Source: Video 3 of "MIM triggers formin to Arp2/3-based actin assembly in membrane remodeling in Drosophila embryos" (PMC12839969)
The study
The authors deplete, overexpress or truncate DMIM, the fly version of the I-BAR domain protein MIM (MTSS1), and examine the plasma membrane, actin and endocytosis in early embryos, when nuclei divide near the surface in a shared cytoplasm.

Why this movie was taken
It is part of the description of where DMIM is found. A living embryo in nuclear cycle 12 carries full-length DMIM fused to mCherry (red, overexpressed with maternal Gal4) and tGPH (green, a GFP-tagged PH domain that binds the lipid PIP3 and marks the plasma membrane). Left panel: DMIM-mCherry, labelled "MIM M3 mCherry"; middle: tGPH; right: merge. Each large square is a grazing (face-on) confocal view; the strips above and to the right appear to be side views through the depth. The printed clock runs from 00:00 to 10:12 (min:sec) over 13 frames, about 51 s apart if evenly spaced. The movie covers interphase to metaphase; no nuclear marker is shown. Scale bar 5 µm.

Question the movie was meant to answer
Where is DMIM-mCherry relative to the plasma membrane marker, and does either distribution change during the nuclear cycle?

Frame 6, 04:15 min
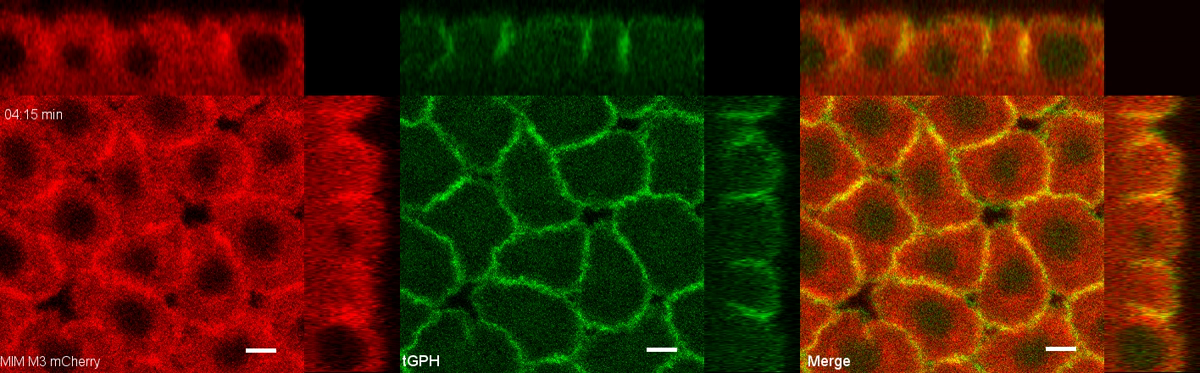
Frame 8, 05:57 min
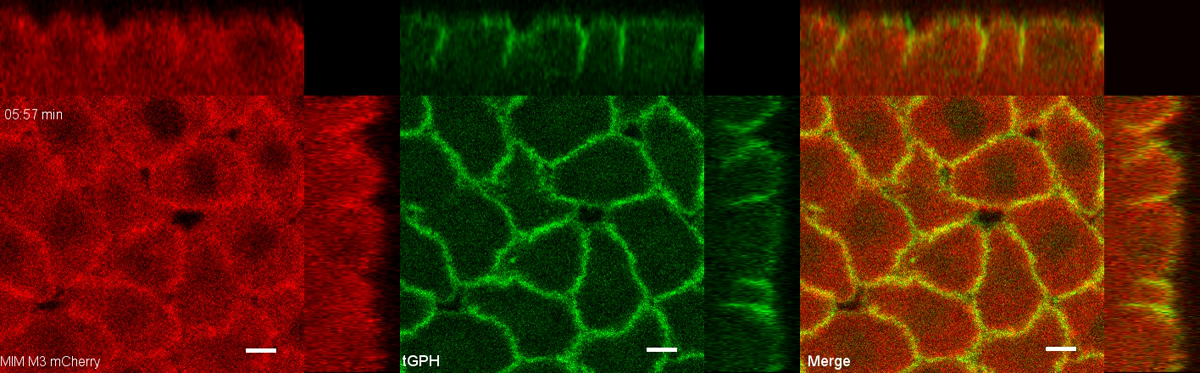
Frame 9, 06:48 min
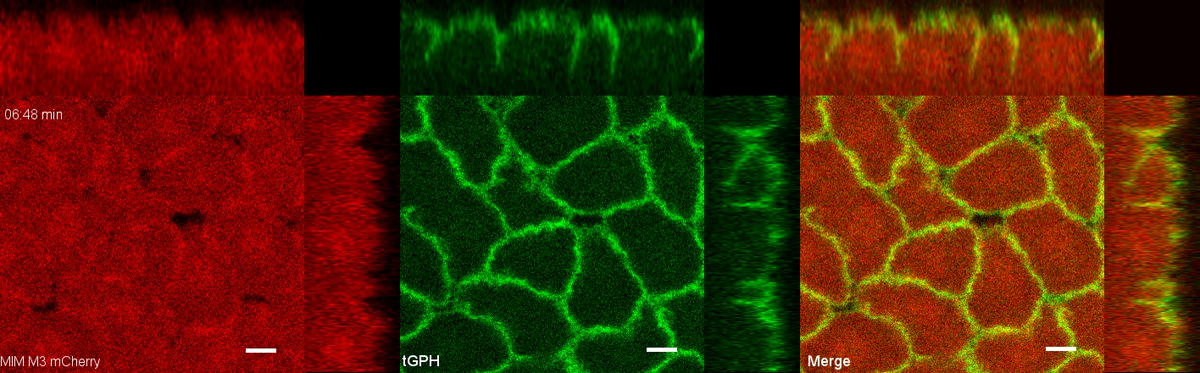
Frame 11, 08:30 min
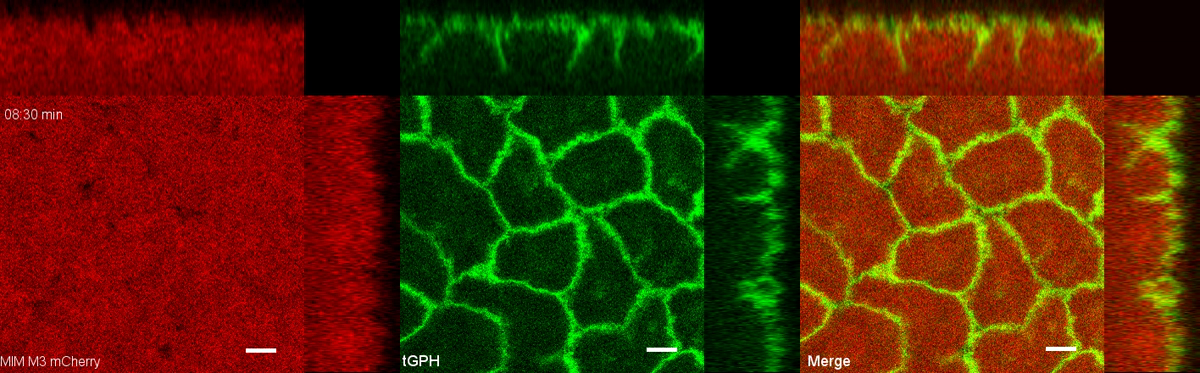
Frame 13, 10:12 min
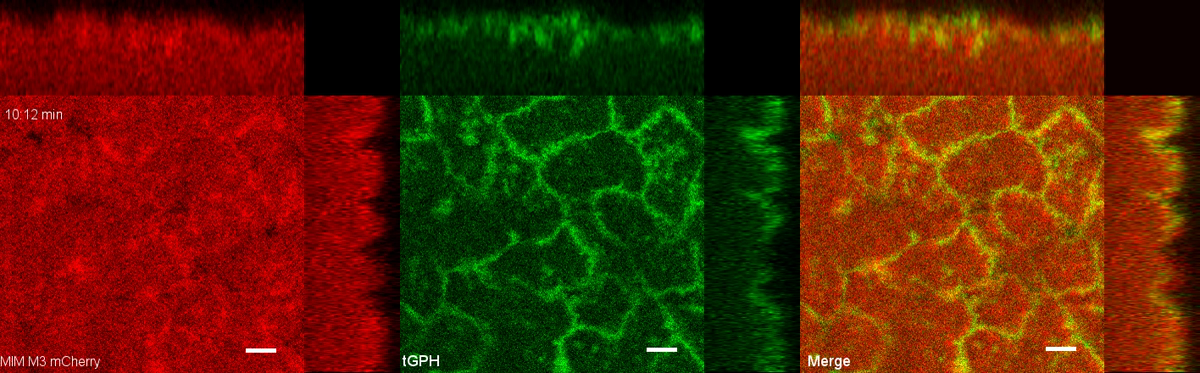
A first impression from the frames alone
DMIM leaves the furrows after the nuclei start to fill, while tGPH furrows stay intact. Frames: nuclei exclude DMIM at 05:06 and are partly filled at 05:57, yet border bands of DMIM are still visible then. The bands fade at 06:48 and are almost gone by 07:39-08:30, while tGPH borders stay continuous and their spikes keep their depth. Nuclear opening therefore starts before the main loss, so the furrow is not simply disappearing. Inference: a mitotic switch releases DMIM from membrane or cortical actin, and furrows can be held with little DMIM. Passive drainage into nuclei is a weaker explanation, because it would lower the cytoplasmic pool but should not selectively remove the contrast between border and cytoplasm unless binding is weak and concentration-dependent.

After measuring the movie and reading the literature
A membrane-bending protein leaves furrows as mitosis begins
In one living fly embryo the membrane-bending protein DMIM faded from the furrows between nuclei over about two and a half minutes, starting around the time the nuclei became leaky, while the furrows stayed; the paper itself reports and plots this loss.

DMIM-mCherry leaves the furrows of this embryo at mitosis, and the furrows remain. What these files cannot settle comes first: what causes the loss (no kinase, phosphosite or FRAP data), and its exact order relative to nuclear opening (51 s frames).

Seen. With borders taken from tGPH, DMIM was 1.25 times brighter there than in nearby cytoplasm at 05:06. At 05:57 nuclei had gone from 0.34 to 0.64 of cytoplasmic level and the border ratio was 1.24. By 06:48 it had fallen in 14 of 14 domains, and it reached 1.02 by 08:30, while the tGPH ratio rose from 2.7 to 3.3. tGPH borders and spikes stayed sharp. Videos labelled full-length DMIM repeat the loss: 10 of 10 domains in Video 4 and 17 of 17 in Video 9.

The delay is less secure. From 05:06 to 05:57, 7 of 14 domains fell and 7 rose, as expected for no change. But a red-only measure had 10 of 15 already lower, and 3 of 4 side-view spikes were lower. More filled domains did not lose DMIM sooner. Video 4 gives conflicting answers, and Video 9 skips the moment.

Dilution into nuclei fits the 05:57 frame, where border and cytoplasm drop together, but not the rest: cytoplasm returns to its starting level as border excess falls from 29 to 2 grey levels. In the one I-BAR-GFP movie the protein also enters nuclei, yet its ratio goes only from 1.70 to 1.63, slightly down in 8 of 12 domains. In the one I-BAR-CD movie the ratio fell in 15 of 17 domains in one step and ended near 1.17. Inference: sequence outside the I-BAR makes attachment sensitive to mitosis, and WH2 is not required for much of the loss in that movie. The constructs differ in expression and tag, so this is a lead only.

That furrows can be held with little DMIM is seen for about two minutes; depletion shortens metaphase furrows (Fig. 2E).

The source paper already states the loss and the tGPH rise, plots them (Fig. 3J) and shows endogenous DMIM reduced beside uniform Dlg (Fig. 3A). Fig. S1I appears to be this embryo without the 05:57 frame. The nearest other paper shows dynamin and clathrin leaving metaphase furrows at this stage. What is left as new is a timing hint from one frame: real loss, already reported, low interest.

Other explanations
Passive dilution into nuclei as the main cause: about 0.08. It fits frame 8, where border and cytoplasm fall together (168 to 152, 134 to 123). It does not fit frames 9-11, where cytoplasm recovers while border excess goes to about zero, or v7. A weak, concentration-dependent binding alone would give borders back as cytoplasm recovers; they do not return by frame 11.
Loss of a partner or shape cue (Rac-GTP, branched actin, protrusions, tension) rather than a change in DMIM itself: about 0.4 as the route, compatible with the best explanation. I-BAR alone staying argues against simple loss of the lipid site; otherwise untested.
Furrow disappearance, focus or drift: under 0.03.
Bleaching or display scaling: under 0.03.
Overexpression artefact: under 0.05 for the direction, since Fig. 3A shows endogenous DMIM reduced at metaphase with Dlg uniform and v4 is in the dmim mutant; timing might still be altered.
tGPH reports PIP3, so its rise need not mean more membrane; Dlg in Fig. 3A is the independent furrow marker.

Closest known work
PMC12839969 (source; opened): same loss, same contrast with tGPH, same truncation logic. Left as new: only the timing against nuclear filling, from one frame.
PMC4359736 (opened), the nearest other paper: in the syncytial embryo dynamin and clathrin light chain sit on intercap membrane in interphase and prophase and deplete from metaphase furrows, while the furrows are long. Same pattern, different proteins; no I-BAR protein in the passages returned.
PMC11615175 (opened), MTSS1 review: I-BAR, WH2 and a CK1-delta phosphodegron for degradation; no mitotic release in the passages returned.
PMC9998662, PMC6411742, PMC10501449 (not opened, abstract openings only): MIM in dendritic filopodia, predicted motifs, vesicle fusion; no mitotic release mentioned there.

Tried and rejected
Automatic seeds split domains along nuclei; seeds in intercap gaps gave nan values; replaced by 14 hand-picked nuclei. A whole-frame ridge score was dominated by nuclear edges and noise. Voronoi borders drift even in v7, where the band is plain (1.24 to 0.99).
v4 order: own-ridge ratio falls already in the filling frame (1.71, 1.45, 1.20); split-pixel ratio does not (1.37, 1.36, 1.14), and per domain only 1 of 6 fell in that step, then 10 of 10. Six domains and two conflicting measures: unresolved. Its noise floor is about 0.92, so only changes within v4 were used.
v5 was judged by eye only. v9 shows one panel although its caption names two genotypes.
My first report gave the delayed-switch reading 0.4 and put I-BAR-GFP as unchanged; both are narrowed here after a check.

